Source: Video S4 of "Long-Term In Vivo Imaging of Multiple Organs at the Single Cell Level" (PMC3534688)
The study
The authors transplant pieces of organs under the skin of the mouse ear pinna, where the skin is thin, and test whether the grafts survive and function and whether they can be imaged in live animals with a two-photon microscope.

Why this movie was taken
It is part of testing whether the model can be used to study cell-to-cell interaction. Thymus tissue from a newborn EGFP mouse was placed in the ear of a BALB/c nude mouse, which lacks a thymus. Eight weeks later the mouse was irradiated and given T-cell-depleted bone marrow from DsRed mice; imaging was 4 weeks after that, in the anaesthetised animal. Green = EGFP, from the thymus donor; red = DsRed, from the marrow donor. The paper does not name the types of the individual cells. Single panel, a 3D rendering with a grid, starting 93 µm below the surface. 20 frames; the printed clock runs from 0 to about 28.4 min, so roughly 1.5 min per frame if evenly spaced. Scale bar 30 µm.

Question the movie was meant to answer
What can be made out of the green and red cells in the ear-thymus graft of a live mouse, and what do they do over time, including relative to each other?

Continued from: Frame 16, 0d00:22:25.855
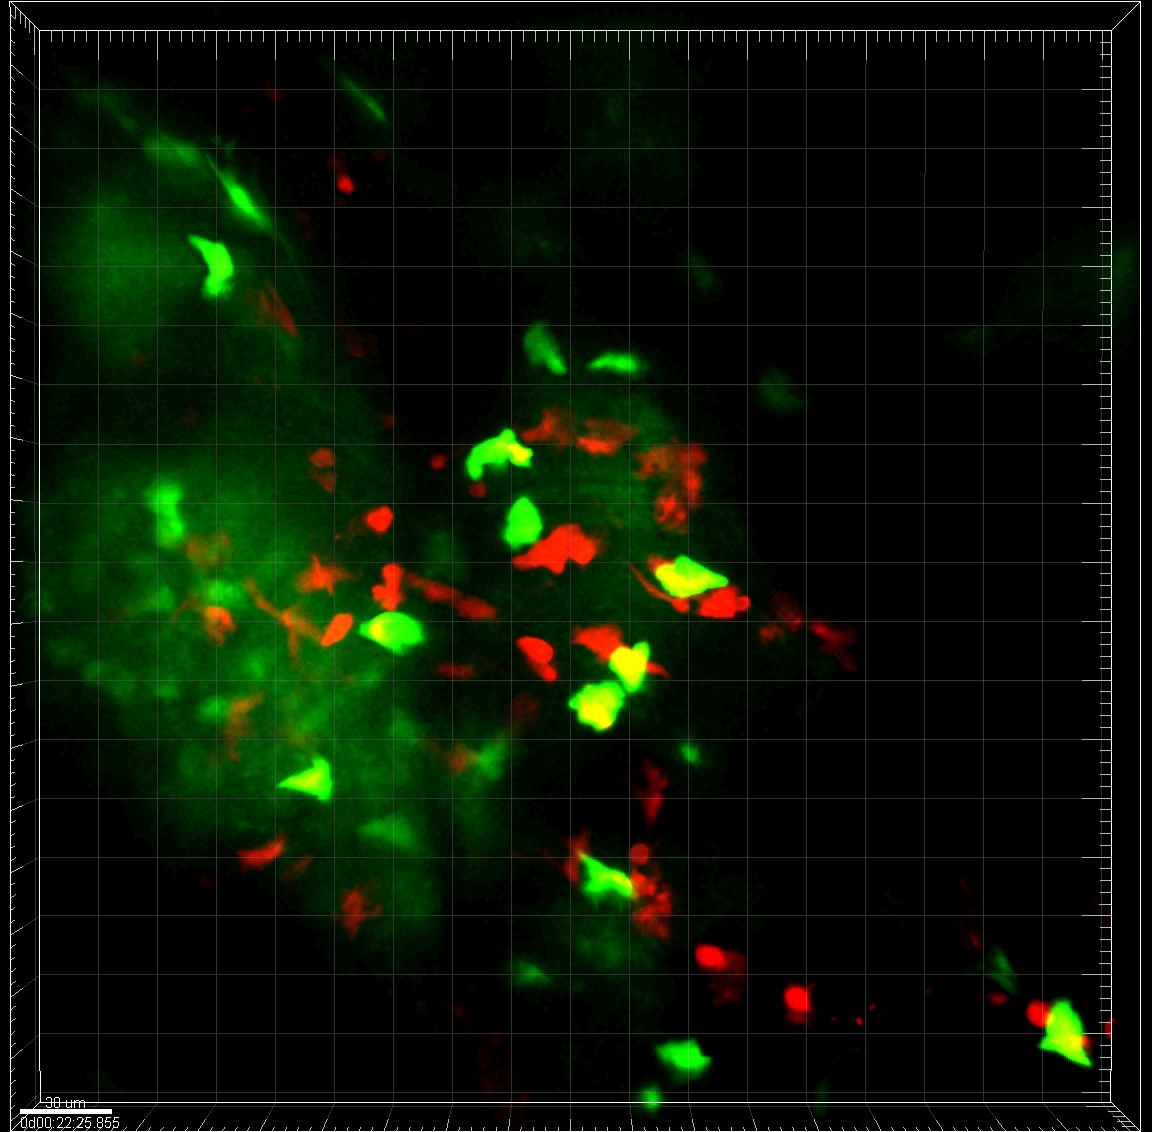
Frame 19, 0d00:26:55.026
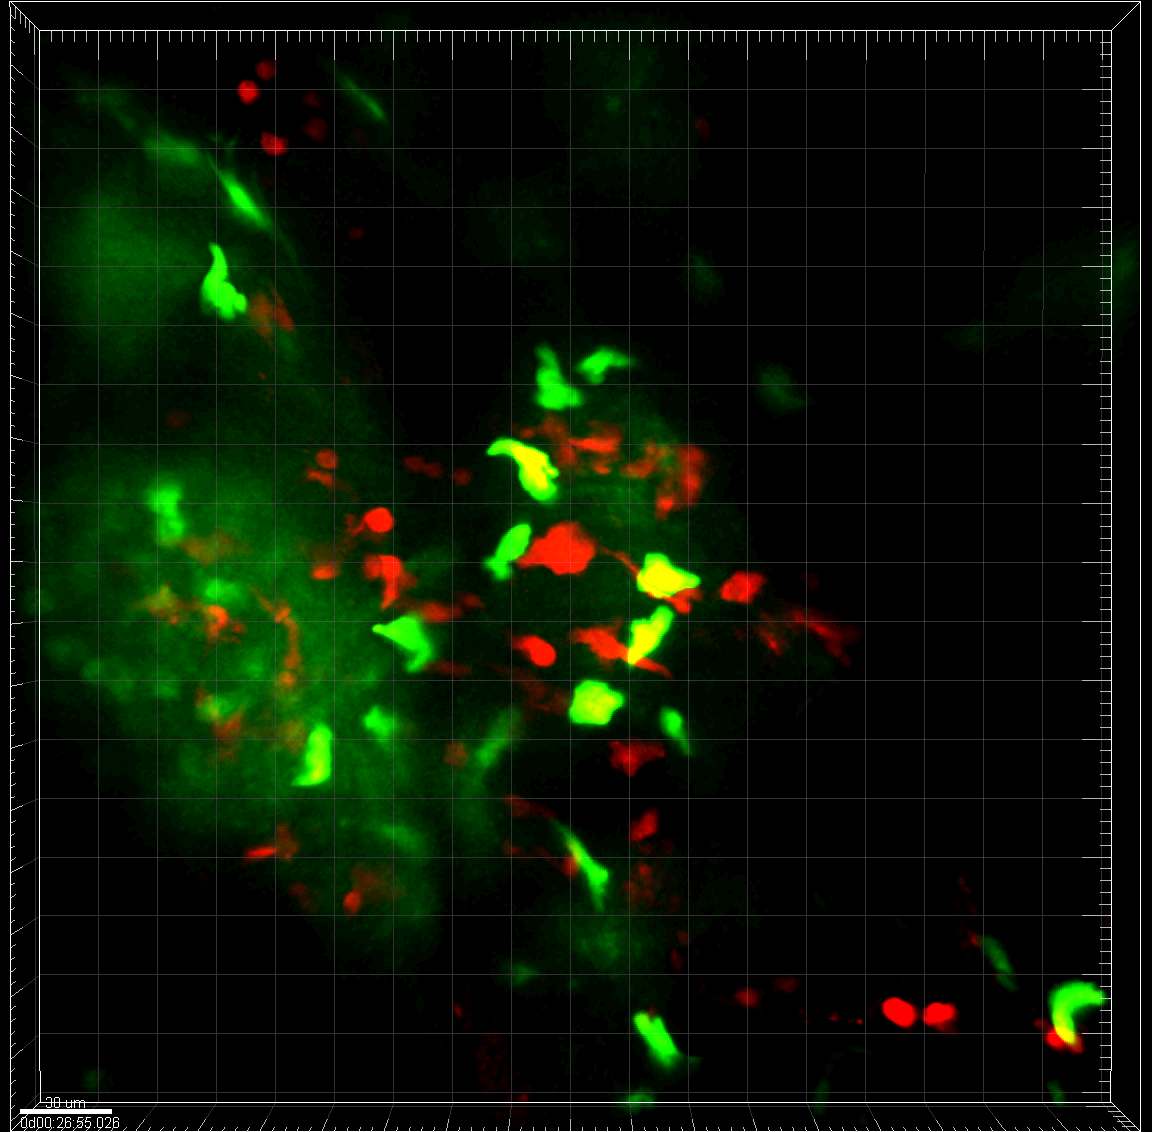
Several donor cells now carry their double signal with them as they move, which shifts the balance back toward internal DsRed material or autofluorescence in those cells. Simple spectral bleed-through is less likely, because other bright EGFP cells remain almost free of DsRed. Beneath the DsRed arch, the EGFP cell flows into its former tip; double signal spreads through more of its body and persists as it bends away, so my reading of contact at the tip alone was too simple. The former border cell shifts about 8 µm farther inward and its rounded DsRed neighbour separates, yet DsRed still covers over three-quarters of it, although a thin DsRed process still touches it.

The lower pair of donor cells parts: one elongates and crawls roughly 12 µm, the other stays and rounds up.

Other contacts still behave as surface contacts. The large DsRed cell keeps its EGFP partner as that cell narrows, and the partner gains almost no double signal. The EGFP cell that left the lower cluster becomes nearly free of DsRed except at its touching tip, while a distant EGFP cell curls into a hook with double signal mainly at the end touching DsRed. Round DsRed cells reappear in file along the outer track, favouring a vessel, though one apparently pauses there.

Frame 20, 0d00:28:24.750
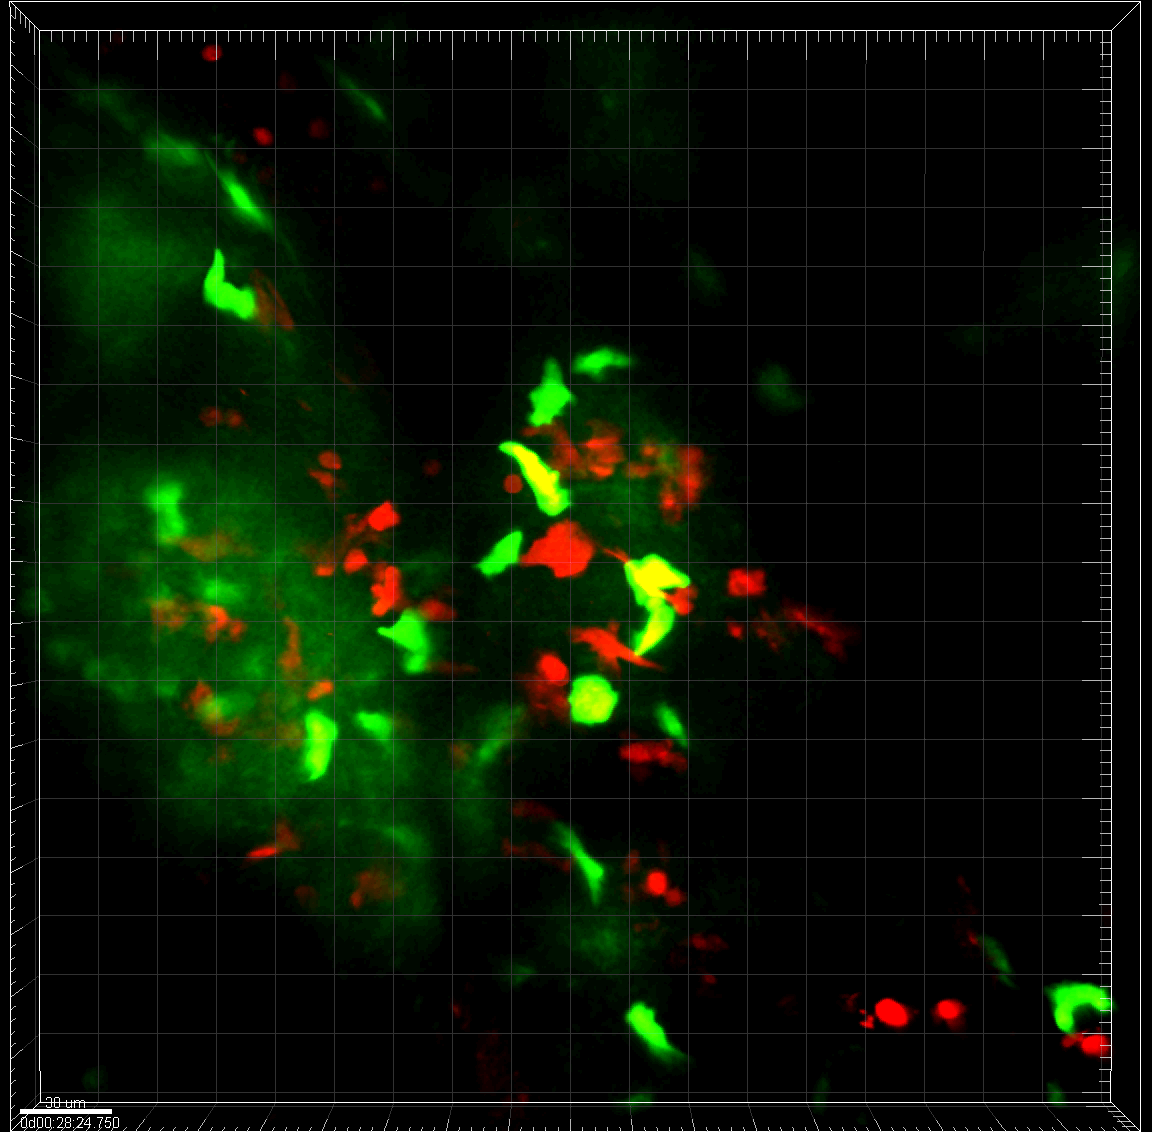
Donor cells re-form contacts with each other and with marrow-derived cells. The former border cell, still strongly double-signal, extends toward the elongated donor cell below, and the two close around a small DsRed cell in the notch between them. At the rounded donor cell, a DsRed cell advances about 7 µm, nearly 5 µm/min, to its edge.

Double signal now seems to have at least two origins. The hook-shaped EGFP cell opens and loses it at its tip as its DsRed neighbour shifts away, and the EGFP cell that left the lower cluster has now lost all of it, fitting apposition or depth overlap. The cell beneath the arch straightens yet keeps it along its body, and the rounded cell stays diffusely double, better fitting ingested material or autofluorescence.

Two round DsRed cells on the outer track, if the same individuals, each shift only about 3 µm, in opposite directions, and one has stayed within about 5 µm for some 4.5 minutes. This weakens a free-flow vessel reading, though they could be adhering to a vessel wall.

Over 28 minutes, the graft hosts motile cells of both origins with transient and longer contacts; their identities and any signalling remain unproven.

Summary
The thymus graft combines donor tissue with marrow-derived cells. In a normal thymus, progenitors mature through repeated contact with epithelial and dendritic cells. Here I can judge only occupancy, movement and apparent contact.

At 0 min, DsRed cells already lie among EGFP spindles, diffuse donor tissue and large angular EGFP cells. The outer spindles hold still throughout, so the movement is real. By 9 min, small DsRed cells have crawled at about 5–7 µm/min, while a large one has rounded up. It stays parked through 18 min, then reaches its EGFP neighbour by 22 min, perhaps joined by a dimmer DsRed cell, and remains beside it.

Angular EGFP cells crawl too, more slowly. Between 13 and 22 min, contacts form, slide and break, and a second EGFP body comes into view beside the lower double-signal cell and separates. The upper double-signal cell nearly loses its DsRed signal by 18 min and regains it near other DsRed cells by 27 min. By 27–28 min, double signal travels with some EGFP cells but leaves others. Two EGFP cells finally close around a small DsRed cell.

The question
The movie answers it partly. It clearly shows surviving donor cells and marrow-derived cells together in the living graft, with fixed and motile EGFP cells and both small, fast and larger, slower DsRed cells (0, 9 and 18 min). Apparent contacts range from brief passes to associations lasting several minutes: DsRed cells against the lower double-signal cell (9–18 min), the large DsRed cell with its EGFP neighbour (22–28 min) and the paired EGFP cells around a DsRed cell (28 min). One DsRed cell apparently leaves an upper EGFP cell and reaches the border EGFP cell about 30 µm away (4–13 min). Overlap in depth and gaps between frames leave some contacts and identities uncertain. The movie does not show cell types, signalling, T-cell maturation or graft function.

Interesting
1. Some donor cells migrate persistently. One EGFP cell travels about 46 µm in 27 min from the graft's outer edge toward its centre (about 1.7 µm/min); another covers about 40 µm beside the fixed spindles. They could be long-lived macrophages, since about 70% of one thymic macrophage population was still donor-derived six weeks after grafting embryonic thymus (PMC9754631); dendritic cells are another possibility. Those grafts were not irradiated, as this mouse was. Motility is fairly certain, identity is not. Test: closer-spaced tracking, then CD45, F4/80, CD11c, TIM4 and EpCAM staining.

2. Double signal has mixed behaviour. In the inward-moving cell, the DsRed-positive share rises from almost none to over three-quarters after DsRed cells reach it, and stays there when a DsRed neighbour leaves. In the EGFP cell at the lower cluster, it peaks near two-thirds and then vanishes. Other bright EGFP cells lack it, arguing against simple bleed-through. Uptake in the first and apposition in the second are possible; confidence is low because the display saturates and overlap and autofluorescence remain. Test: spectral imaging, single-colour controls, optical sections and sorted cells.

3. Round DsRed cells recur in file along an outer track, usually replaced between frames, but one pauses for about 4.5 min near the end. They could be adhering in a vessel or crawling along a tissue border; confidence is low to moderate. Test: intravascular dextran, endothelial labelling and second-scale imaging.

